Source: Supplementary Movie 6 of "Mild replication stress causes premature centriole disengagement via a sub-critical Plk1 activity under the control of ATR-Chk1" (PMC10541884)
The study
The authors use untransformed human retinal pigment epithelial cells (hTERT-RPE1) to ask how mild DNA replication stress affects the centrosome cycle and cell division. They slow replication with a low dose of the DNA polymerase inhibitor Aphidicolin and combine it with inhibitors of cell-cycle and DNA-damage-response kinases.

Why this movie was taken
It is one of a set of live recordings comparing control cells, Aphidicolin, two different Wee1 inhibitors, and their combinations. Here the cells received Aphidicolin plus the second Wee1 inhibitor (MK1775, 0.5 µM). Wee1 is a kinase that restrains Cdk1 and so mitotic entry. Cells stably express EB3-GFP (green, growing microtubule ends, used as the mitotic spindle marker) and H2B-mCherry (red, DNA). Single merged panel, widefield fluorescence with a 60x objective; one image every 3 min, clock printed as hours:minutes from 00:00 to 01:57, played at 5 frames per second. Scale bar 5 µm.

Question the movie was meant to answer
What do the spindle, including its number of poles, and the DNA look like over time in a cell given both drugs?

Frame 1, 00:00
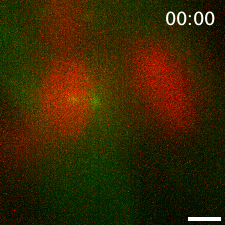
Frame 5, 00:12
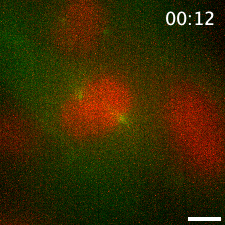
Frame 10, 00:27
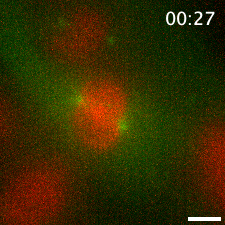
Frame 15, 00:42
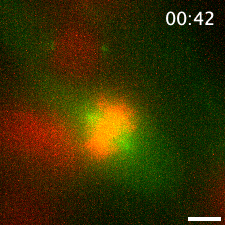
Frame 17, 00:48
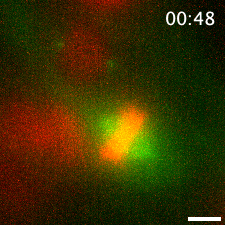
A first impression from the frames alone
Centrosomes stay fully separated for at least about 90 min before mitotic entry, despite Wee1 inhibition. Frames: the upper cell has two EB3 foci flanking its nucleus from the start, about 6.5 to 8 µm apart, yet the nucleus stays smooth until about 01:36. The central cell goes from foci 3 µm apart to probable envelope breakdown in about 30 to 36 min. Established knowledge: Wee1 inhibition should ease Cdk1 activation, and separation depends on Nek2/Plk1/Cdk1 and Eg5. Inference: the centrosome programme may run ahead of nuclear commitment, perhaps because ATR/Chk1 signalling from slowed replication still holds entry while local centrosomal kinase activity is released. This bears directly on uncoupling of the centrosome and DNA cycles. Early separation also occurs in untreated cells, so one cell cannot assign it to the drugs.

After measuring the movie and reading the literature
Centrosomes parted 96 minutes before mitosis began
In one cell of two watched under aphidicolin plus a Wee1 inhibitor, the two centrosomes sat 5 to 9 µm apart across an intact nucleus for about 96 minutes or more before it opened; this is probably an ordinary long wait before division, and one cell cannot show that the drugs caused it.

First, what could not be tested. The claim needs separation-to-breakdown intervals in control and single-drug cells, and a marker of cell-cycle phase or kinase activity. The clips offer neither: every other followed cell breaks down within about 25 min of its first frame or has already begun.

What is seen. In one of the two cells that enter mitosis in Supplementary Movie 6, two EB3 foci flank the nucleus from the first frame. They average 7.6 µm apart and exceed 5 µm in all 33 frames to 01:36, with H2B between them. At about 01:36-01:39 raw H2B texture rises by half and EB3 enters the nuclear region; the foci become the two poles. They are this cell's centrosomes. The interval is at least 96 min, or at least about 69 min if the early frames, where the left focus is weak, are set aside. The envelope is intact until then; 'uncondensed' is weaker, because H2B brightness climbs for almost an hour beforehand and texture relative to brightness does not jump.

The second cell in the same field, under the same drugs, needs about 24-30 min. So one of two.

Other movies give order only. DMSO and aphidicolin cells have centrosomes well apart before breakdown; both cells given the first Wee1 inhibitor have them close together or overlapping until breakdown. That speaks against early separation as a general effect of Wee1 inhibition, though each condition is one cell and the inhibitor differs.

What it means. The simplest reading is a G2 cell waiting with its centrosomes already apart. The nearest paper I opened shows this as a stable state in Cdk1-blocked U2OS cells (PMC7262599). RPE1 cells lacking cyclin B and ENSA/ARPP19 also separate centrosomes without breakdown (PMC7265243), and Plk1-inhibited cells wait for hours before entry (PMC11962124). Against a routine reading, only 5% of wild-type RPE1 cells have centrosomes over 2 µm apart (PMC4441491). Chance, aphidicolin, MK1775 or both could have lengthened the wait; the ATR/Chk1 mechanism is inference.

Source paper. Fig. 3A uses this movie and shows the foci unmarked. The recordings were scored only for multipolar spindles, and I found no separation interval in the passages read of the text or review file. Supplementary Fig. S2A was not available.

Verdict. Observation confirmed for one cell; cause undecided; what is new is a single example of a known state under this drug pair. The authors' 18 h recordings could settle it.

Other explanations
1. Drug effect as the reader proposed (ATR/Chk1 still holds entry while centrosomal kinase activity is released by Wee1 inhibition). About 12%. For: both drugs present; the source paper shows Aph-driven centriole disengagement in G2 needing ATR/Chk1 and sub-critical Plk1. Against: 1 of 2 cells; no control interval; 2 of 2 cells given PD0166285 have centrosomes close together until breakdown, though that is a different inhibitor; the paper says Wee1 inhibition shortens G2. 
2. Linker failure earlier in interphase, independent of mitotic kinases. About 12%. For: 5% of wild-type RPE1 have centrosomes over 2 µm apart; nocodazole-treated wild-type cells can reach 4-15 µm. The left focus is weak early on, which fits immature centrosomes as well as it fits defocus. Against: stable placement across the nucleus and passage straight into mitosis. 
3. Foci not this cell's centrosomes, or a track swap. About 3%, all in frames 1-9 where the left focus is weak. Against: later track continuous, and the foci become the poles. 
4. Breakdown or condensation dated wrongly. About 3% that breakdown is more than 10 min early; slow condensation before 01:36 is not excluded (brightness rises, texture CV uninformative). 
5. Scale error: Methods do not give a final pixel size; this would change µm, not timing or geometry.

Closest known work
Nearest, PMC7262599 (opened, passages): U2OS cdk1as cells arrest in late G2 with separated centrosomes and an intact envelope; about 10 µm before breakdown in unperturbed cells. Same: separated centrosomes held before breakdown. Left as new here: only that one RPE1 cell under Aph plus MK1775 held this state for at least 69-96 min and then entered mitosis. 
PMC11962124 (opened, passages): Plk1 inhibition delays entry for hours in HeLa, U2OS and RPE1, with a prophase-like state and intact envelope. Differs: Plk1 inhibited, chromosomes condense progressively; passages read give no centrosome spacing. 
PMC7265243 (opened, passages): RPE1 lacking cyclin B and ENSA/ARPP19 separate centrosomes and stay prophase-like without breakdown. Differs: depletion, compacted nucleus, no entry. 
PMC4441491 (opened, passages): baseline RPE1 spacing 0.5-1 µm, 5% over 2 µm. 
PMC8064503 (opened, passages): EGF-treated HeLa in G2, about 8 µm between separated centrosomes; fixed, no interval. 
PMC12008674 (opened, passages): Wee1 inhibition shortens G2; no centrosome timing found. 
PMC10541884 (opened): source paper. 
PMC1858714 (could not be opened; title only): 'Cyclin B1-Cdk1 activation continues after centrosome separation'. Abstracts only: PMC9226383, PMC6039720, PMC4742190.

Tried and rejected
Automatic top-two-spot distances in the other movies were meaningless when only one focus was visible or edge spots ranked second; only pairs checked by eye were used. Texture CV did not mark breakdown in the upper cell (0.060 against 0.064-0.066 earlier), so condensation timing there rests on raw texture, EB3 entry and the images. Texture in Supplementary Movie 2 saturates after 00:09, so EB3 entry dates breakdown there. Supplementary Movie 4 is unusable. The rise of EB3 at the upper foci (about 13-14 to about 30-40 units) was not claimed as maturation because focus and background change too. A third spot in frame 31 (14 SD, 5.7 SD nearby in frame 32) is not interpreted. I did not systematically search bystander cells for long intervals; a nucleus at upper right shows two foci 3.5 µm apart at 01:42 but does not divide in the clip.

